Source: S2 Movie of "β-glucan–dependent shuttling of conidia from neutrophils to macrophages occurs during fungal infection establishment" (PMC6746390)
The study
The authors inject fungal conidia (spores) into the trunk muscle of living zebrafish embryos about 52 h after fertilization and film how neutrophils and macrophages handle them during the first hours of infection.

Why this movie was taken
The authors had first filmed another fungus, Talaromyces marneffei, and here film live Aspergillus fumigatus conidia in the same way. Neutrophils are green (mpx:EGFP), macrophages red (mpeg1-driven mCherry) and conidia blue (calcofluor; Alexa Fluor 405 in the third clip, to check for a dye artefact). Six separate clips run one after another, each from a confocal time series; they pause at moments the authors mark with a white arrow. Z-stacks were taken continuously, about 33 s each on average. The printed clock is in minutes from the start of imaging, about 10 min after injection; the clips are separate recordings, so it is not continuous across the file. Scale bar 15 µm in the frames seen.

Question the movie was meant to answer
How do neutrophils and macrophages interact with A. fumigatus conidia and with each other, and where are the conidia over time?

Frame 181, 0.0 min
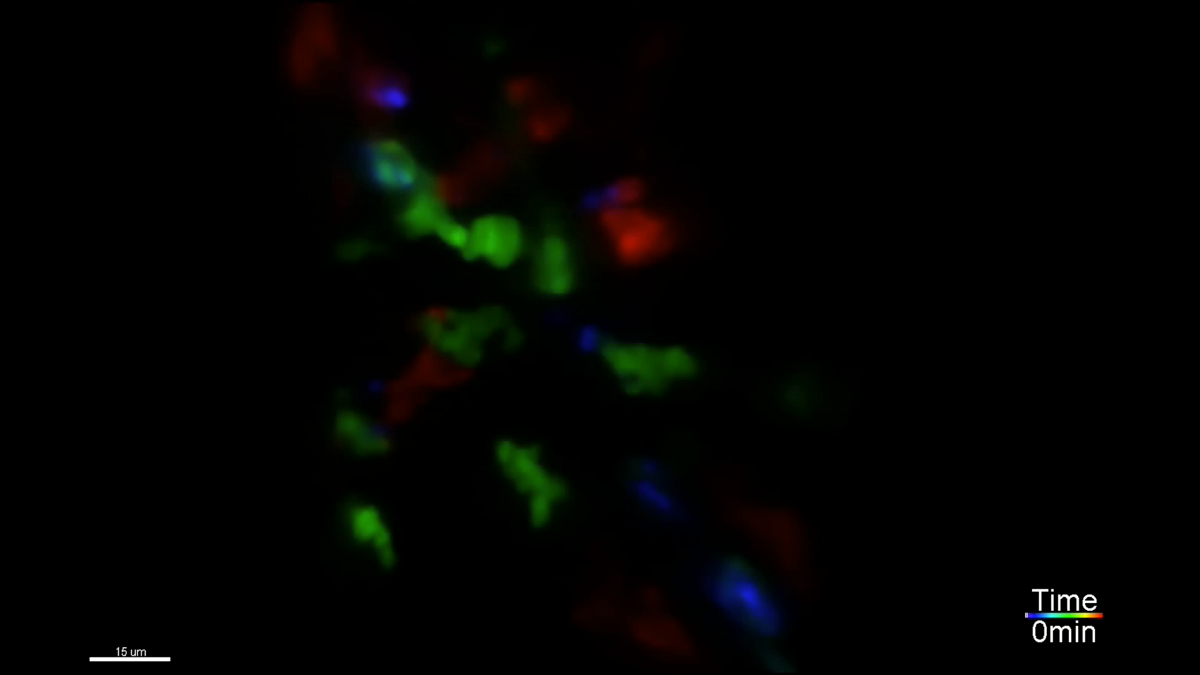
The innate immune system of a zebrafish embryo is meeting *Aspergillus fumigatus* conidia in trunk muscle, at an age when adaptive immunity is not yet working and defence rests on neutrophils and macrophages. In other work, both cell types home in on damage and microbial signals, recognise fungal wall sugars such as β-glucan, and engulf conidia into phagosomes. Macrophages tend to hold and restrain spores, while neutrophils are especially important against germinating fungus. Calcofluor binds wall polysaccharides, so it follows the spore's wall but does not show whether the spore is alive. The film tests which phagocyte takes up a conidium, and whether the spore stays there when the cells meet.

About 10 min after injection, phagocytes are already at the site. Neutrophils are numerous, and their lobed, elongated outlines suggest crawling cells; macrophages lie among them, some closely apposed. Conidia are in mixed states: calcofluor overlaps mpx:EGFP in one neutrophil, probably marking uptake, while another spore sits at a neutrophil's tip and others lie against a macrophage. A few have no obvious host cell. Overlap in one view could also be stacking in depth, so contact and engulfment need to be confirmed by spores moving with their cells.

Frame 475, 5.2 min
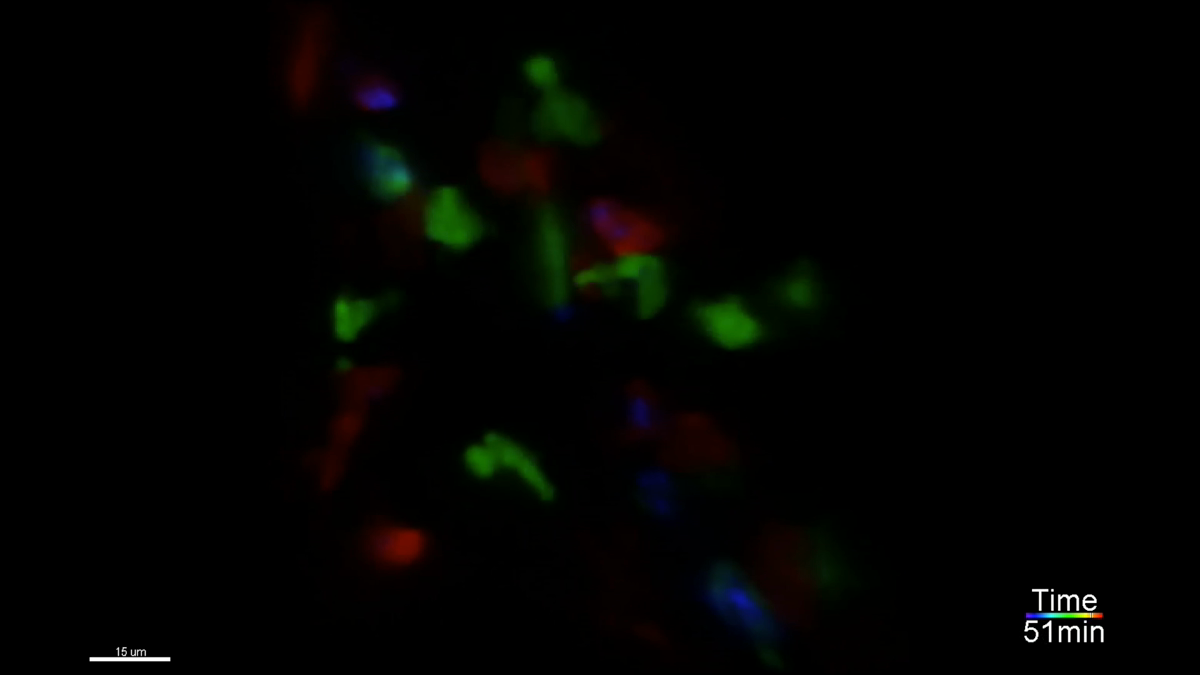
A conidium passes from a neutrophil to a macrophage, so uptake by the first phagocyte was not final. The spore that sat at a neutrophil's tip overlaps that cell's mpx:EGFP at 19 min on the printed clock and stays within its rounded body at 28 min, which supports engulfment. The macrophage beneath touches the pair several times without taking the spore. By 36 min, at the authors' arrow, the neutrophil has stretched away and touches the spore with one end only, while the spore overlaps the macrophage's mCherry. At 40 min the donor still lies against the macrophage but no longer covers the spore; by 43 min the cells are apart, and at 51 min the spore remains with macrophage signal.

The neutrophil probably expelled the spore, or its phagosome, at the contact for the macrophage to take up. Efferocytosis of a dying neutrophil seems less likely, as the donor looks intact and crawls away. A second spore overlaps an elongated neutrophil at 9–19 min, then lies just beyond its tip, possibly released without a recipient. Other spores keep their hosts, so transfer is selective.

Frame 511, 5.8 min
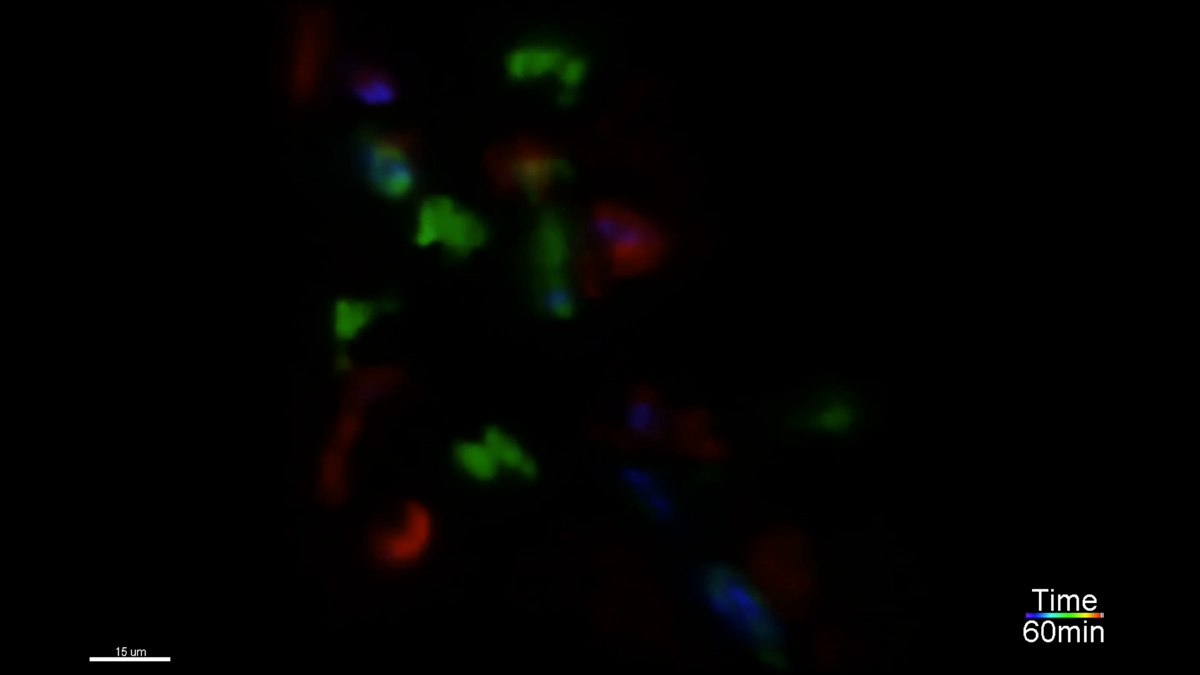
A neutrophil that seemed to have lost its conidium covers it again, which weakens my earlier suggestion of release. From 51 to about 55 min the spore lies at or just beyond the tip of the elongated neutrophil; from 57 min mpx:EGFP surrounds and extends past it. The cell has probably pushed its leading edge over a spore it was still holding, or taken it up again, although a shift in depth could look similar.

Meanwhile the neutrophil that gave up its spore at 36 min is still alive and patrolling. Now hooked and without obvious cargo, it reaches to the second spore at 52–54 min, then folds along the neighbouring spore-bearing macrophage at 55 min and leaves past its upper edge. A donor that crawls and samples other cells almost 20 min later is hard to reconcile with efferocytosis. That macrophage keeps its calcofluor signal throughout, so close contact alone does not make it give up a spore. Another neutrophil travels several micrometres per minute past the recipient macrophage without visibly collecting its spore. Spore-holding phagocytes stay comparatively still.

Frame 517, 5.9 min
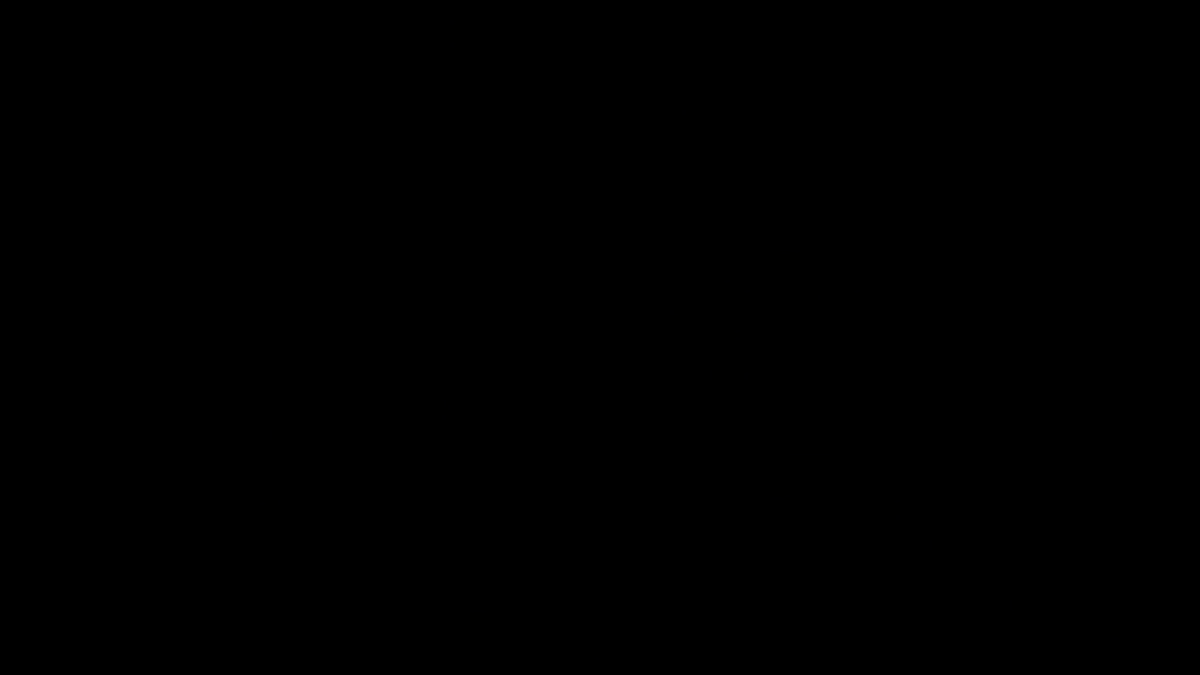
The blackout says nothing about the infection: neutrophil, macrophage and conidial signals vanish together with the printed clock and scale bar, so this is almost certainly the gap between two recordings, not cell death or loss of spores. Cells in the next clip should not be treated as continuations of these.

When last seen, at 60 min, the fungus was still divided between both phagocyte types. Calcofluor overlapped mpx:EGFP in some neutrophils, including the elongated one that had covered its spore again, and mCherry in several macrophages, while other neutrophils carried no visible spore. The first hour in this clip therefore gives one well-supported neutrophil-to-macrophage transfer amid many contacts without one. Being next to a macrophage is probably not sufficient; the donor may also need to release its phagosome, or the recipient to recognise the spore, but the signals here cannot separate those steps.

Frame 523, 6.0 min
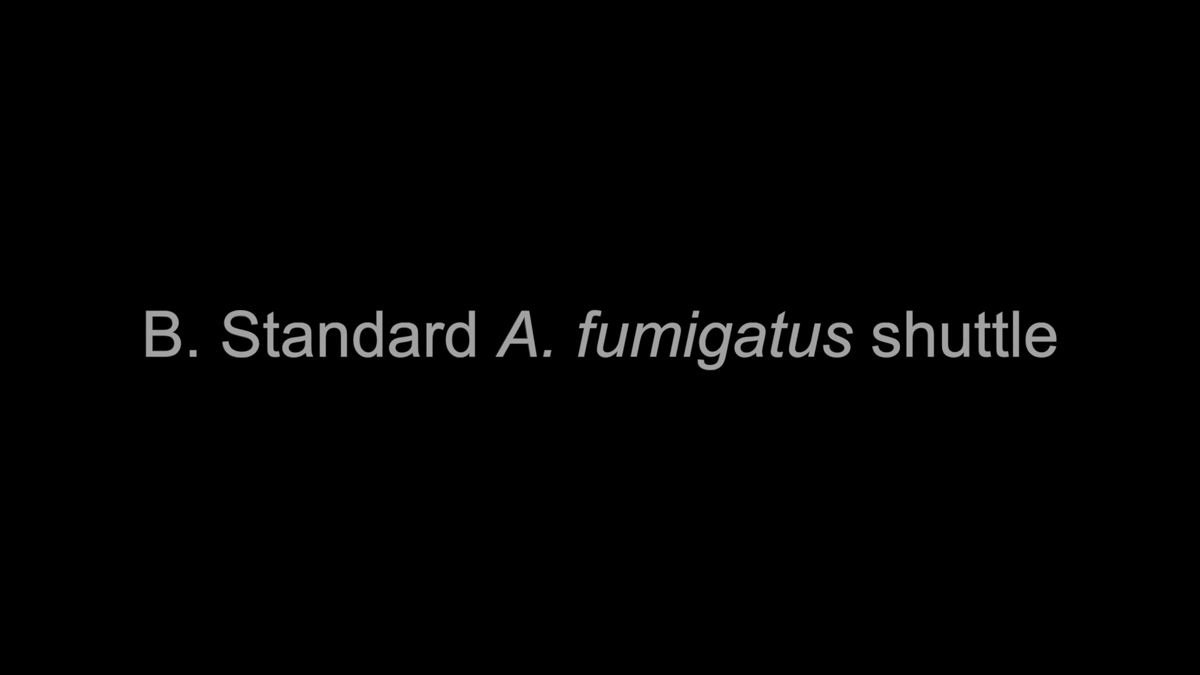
No cells or conidia are visible here. The title card, "Standard *A. fumigatus* shuttle", confirms that the blackout was a break between clips, so the second recording will show different phagocytes and spores.

The authors' word "shuttle" names the kind of event seen in the first clip, where a spore left a living neutrophil and ended up in a macrophage; it is their reading, not new evidence. "Standard" suggests that they regard this as a typical form, with variants probably elsewhere in the film. A second example would make a one-off accident of contact less likely, but one chosen for display cannot show how often it happens. To support a true handover, the spore should first travel inside a neutrophil, then stay with the macrophage after the cells part, while the donor remains intact and motile. A donor that rounded up or broke apart would instead favour efferocytosis.

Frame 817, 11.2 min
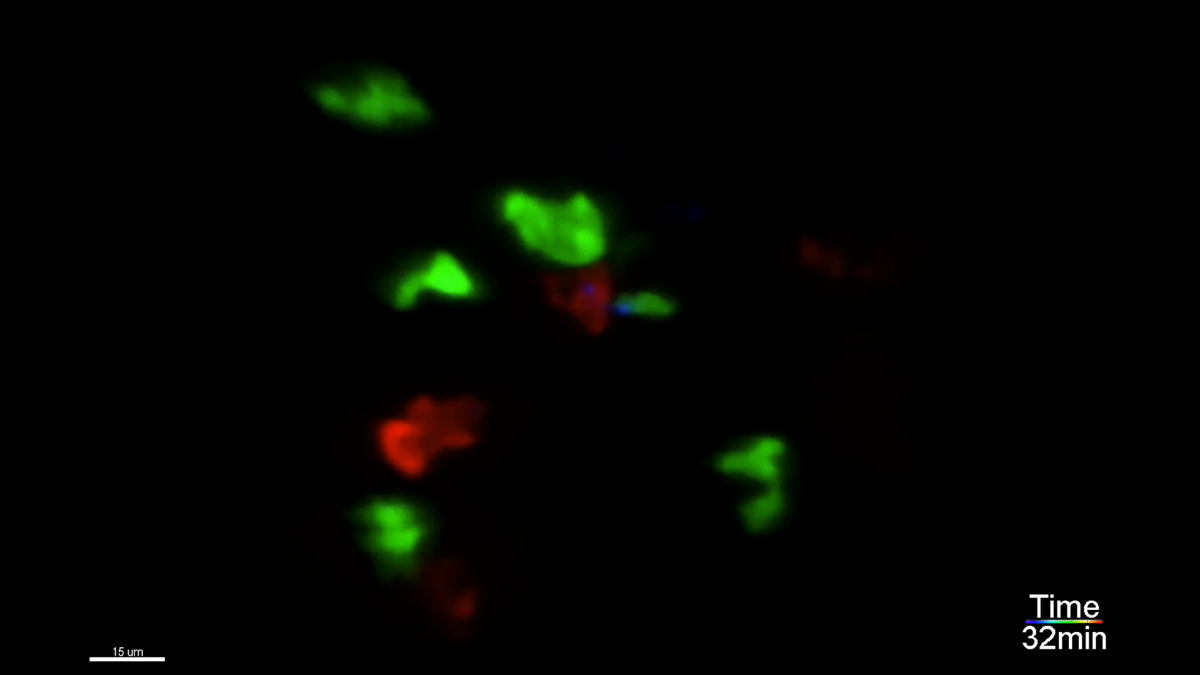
A macrophage probably takes one conidium from a living neutrophil here, while at least one other spore stays with the donor. The small neutrophil carries calcofluor at 3 and 13 min on the printed clock, before any visible macrophage contact. A macrophage without obvious calcofluor comes up, probably the same cell crossing some 40 µm by 13 min, and presses against it at 22 min, when two spots are distinguishable. At the authors' arrow, 27 min, calcofluor overlaps both cells. By 32 min the macrophage contains a faint spot, while the neutrophil has moved to its other side with a brighter one at the end still facing it.

The donor remains compact and shifts position, which favours handover over efferocytosis. Each spore may sit in a separately released phagosome. Which spot was at the arrow is unclear, and the last spore may still be changing hands. Another neutrophil reaches toward the contact at 22 min and withdraws without visible calcofluor, so it is probably only sampling.

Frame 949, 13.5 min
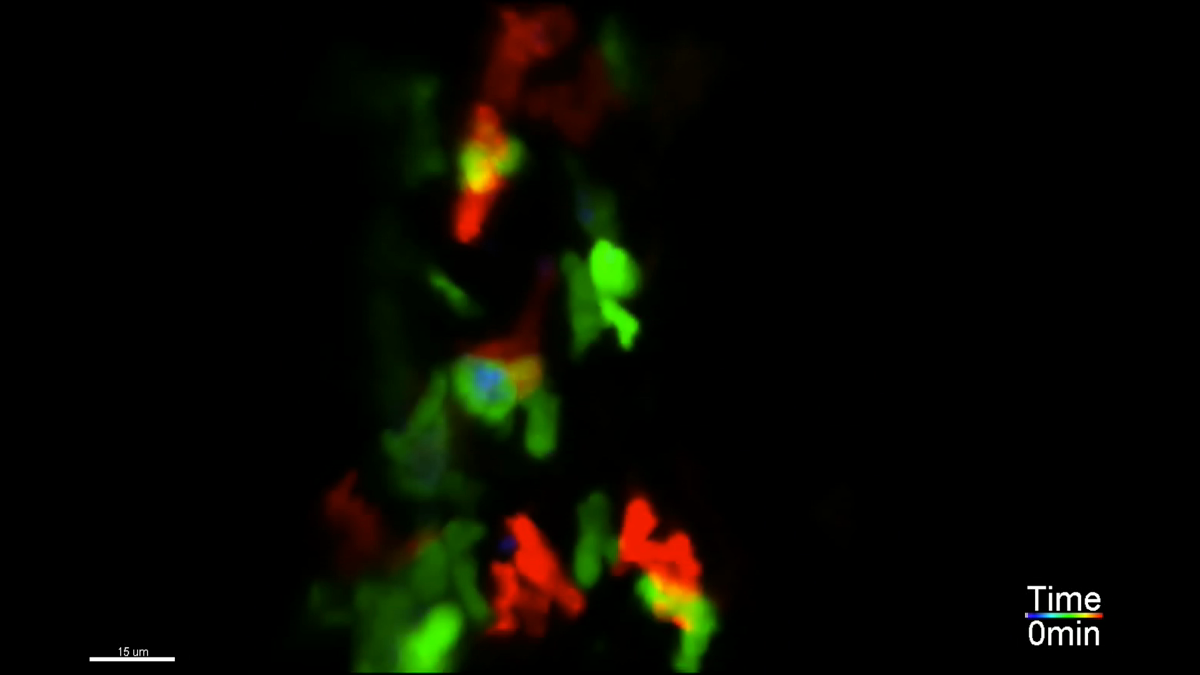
The handover in the second clip holds, and the two conidia end up in different hosts. By 33 min on the printed clock the donor has separated from the macrophage. The macrophage keeps the fainter spore at its lower end until the clip ends at 39 min, while the donor takes the brighter one with it, mostly at its trailing end, and is about 30 µm away by then. One neutrophil can therefore give up one spore and keep another, and it stays motile afterwards, against efferocytosis. Another, branching neutrophil presses against the macrophage's spore at 36–37 min and draws back without it.

The third recording tests whether transfer depends on calcofluor, which binds wall polysaccharides that phagocytes may sense. Alexa Fluor 405 labels the spore differently, probably through surface proteins. At 0 min, a rounded neutrophil already surrounds label about 5 µm across, too broad for one resting conidium, so it probably holds several. A macrophage with a long, thin process lies against it, a possible donor and recipient. Elsewhere, mpx:EGFP overlaps macrophage mCherry without obvious spores, which could be contact, stacking in depth or engulfed neutrophil material. No transfer is visible yet.

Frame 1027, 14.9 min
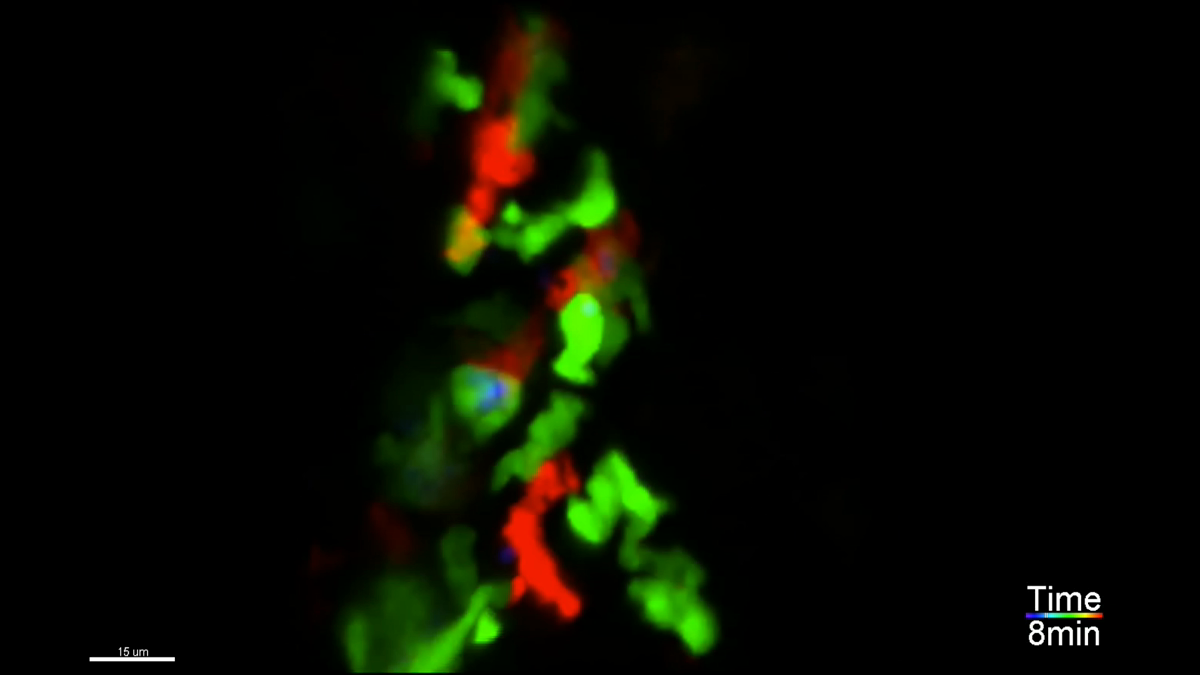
The phagocytes rearrange quickly around conidia that hardly move, and a second possible donor appears. From 1 min on the printed clock, a bright, mobile neutrophil carries a small Alexa Fluor 405 spot, first at its edge and by 5–8 min within its outline, so it probably holds a conidium. A macrophage sends a thin process past it at 4–5 min, then lies against its spore-bearing end at 7–8 min. Another spore, over a dimmer neutrophil at first, now overlaps that macrophage's mCherry; this could be the start of a transfer or stacking in depth.

The rounded neutrophil keeps its large spore load despite continuous macrophage contact, again showing that contact alone is not enough. Other neutrophils change shape and neighbours within a minute or two, probably while scanning. The lower overlap of mpx:EGFP with macrophage mCherry disappears as that macrophage withdraws or leaves the imaged depth, exposing an intact neutrophil, so there engulfed neutrophil material is unlikely.

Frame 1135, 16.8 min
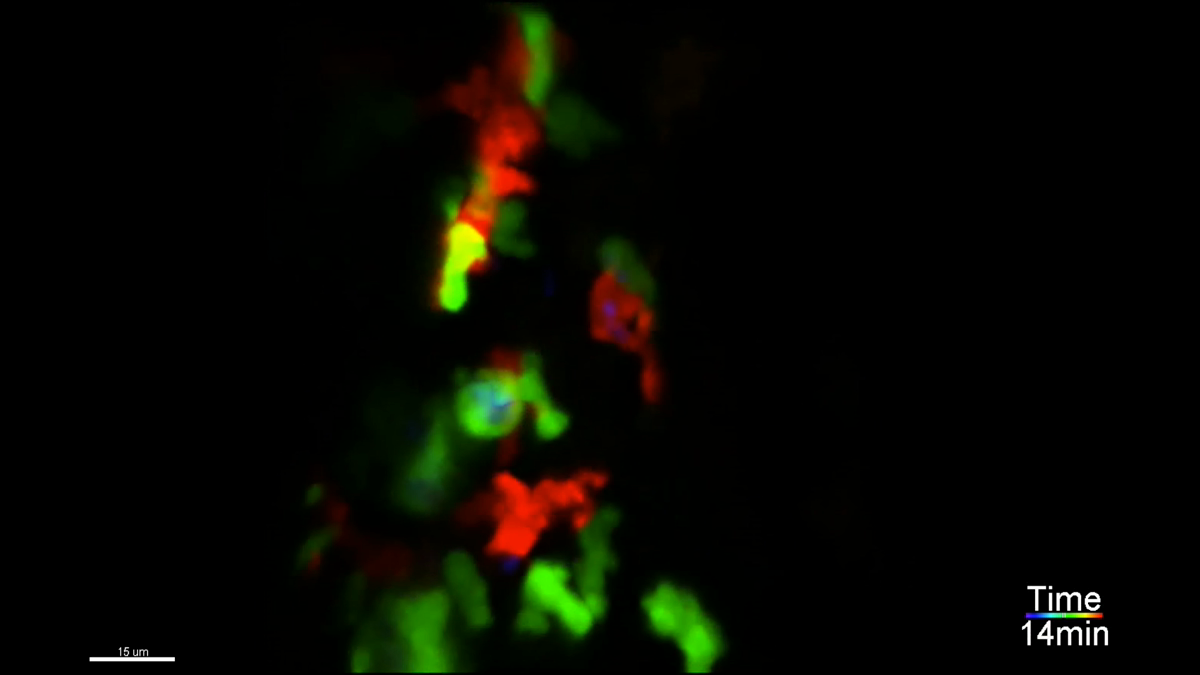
A living neutrophil hands its conidium to a macrophage within about three minutes, and this time the label is Alexa Fluor 405, so transfer does not require calcofluor on the spore wall. At 10 min on the printed clock, the spore lies in the neutrophil's end pressed against the macrophage. By 11 min, at the authors' arrow, the cell has stretched away from the contact, with the spore at its very tip against mCherry. At 13 min the spore is inside the macrophage outline while a thin neutrophil tip still nearly touches it; at 14 min the cells are apart and the spore stays with the macrophage.

The donor, intact and motile, moves on to overlap the upper macrophage, which argues against efferocytosis. It may have released the spore from its trailing end as it reversed direction.

The same macrophage probably collects a second conidium at almost the same time. At 9–10 min a fainter spot splits from the label over the dim neutrophil lying against it, moves about 9 µm within mCherry and ends beside the first spore, while some label stays with the dim neutrophil. Overlap in depth makes that donor less certain. The rounded neutrophil still keeps its load.

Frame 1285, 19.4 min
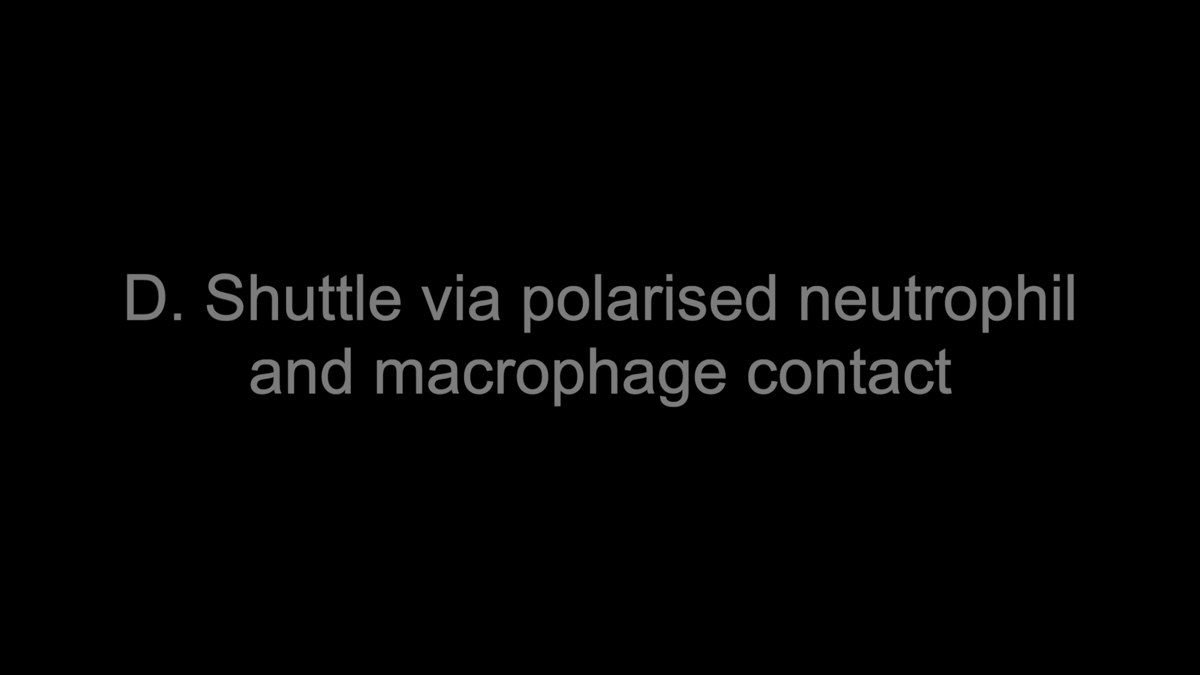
The transferred conidium stays put: the recipient macrophage keeps two Alexa Fluor 405 spots through large shape changes until 28 min on the printed clock, so the handover lasts at least 14 min. A bright neutrophil, probably the returning donor, reaches this macrophage by 19–20 min and rounds up against it by 28 min without visibly taking a spore back. The adjacent dim neutrophil still shows label as well, so it probably carried more than one spore and gave up only one.

The rounded neutrophil also keeps its load despite continued macrophage contact and passing neutrophils, so release probably depends on the donor's state or cargo. A lone spore hardly moves and has no lasting host: neutrophils pass over it at 18 and 23–24 min without removing it, and the lower macrophage extends over its position from 26 min, perhaps beginning direct uptake. Meeting a spore is thus no guarantee of taking it.

The title card introduces a new recording and the authors' reading, "polarised" contact. That would fit spores leaving from one end of a crawling neutrophil, but whether front or rear remains to be seen.

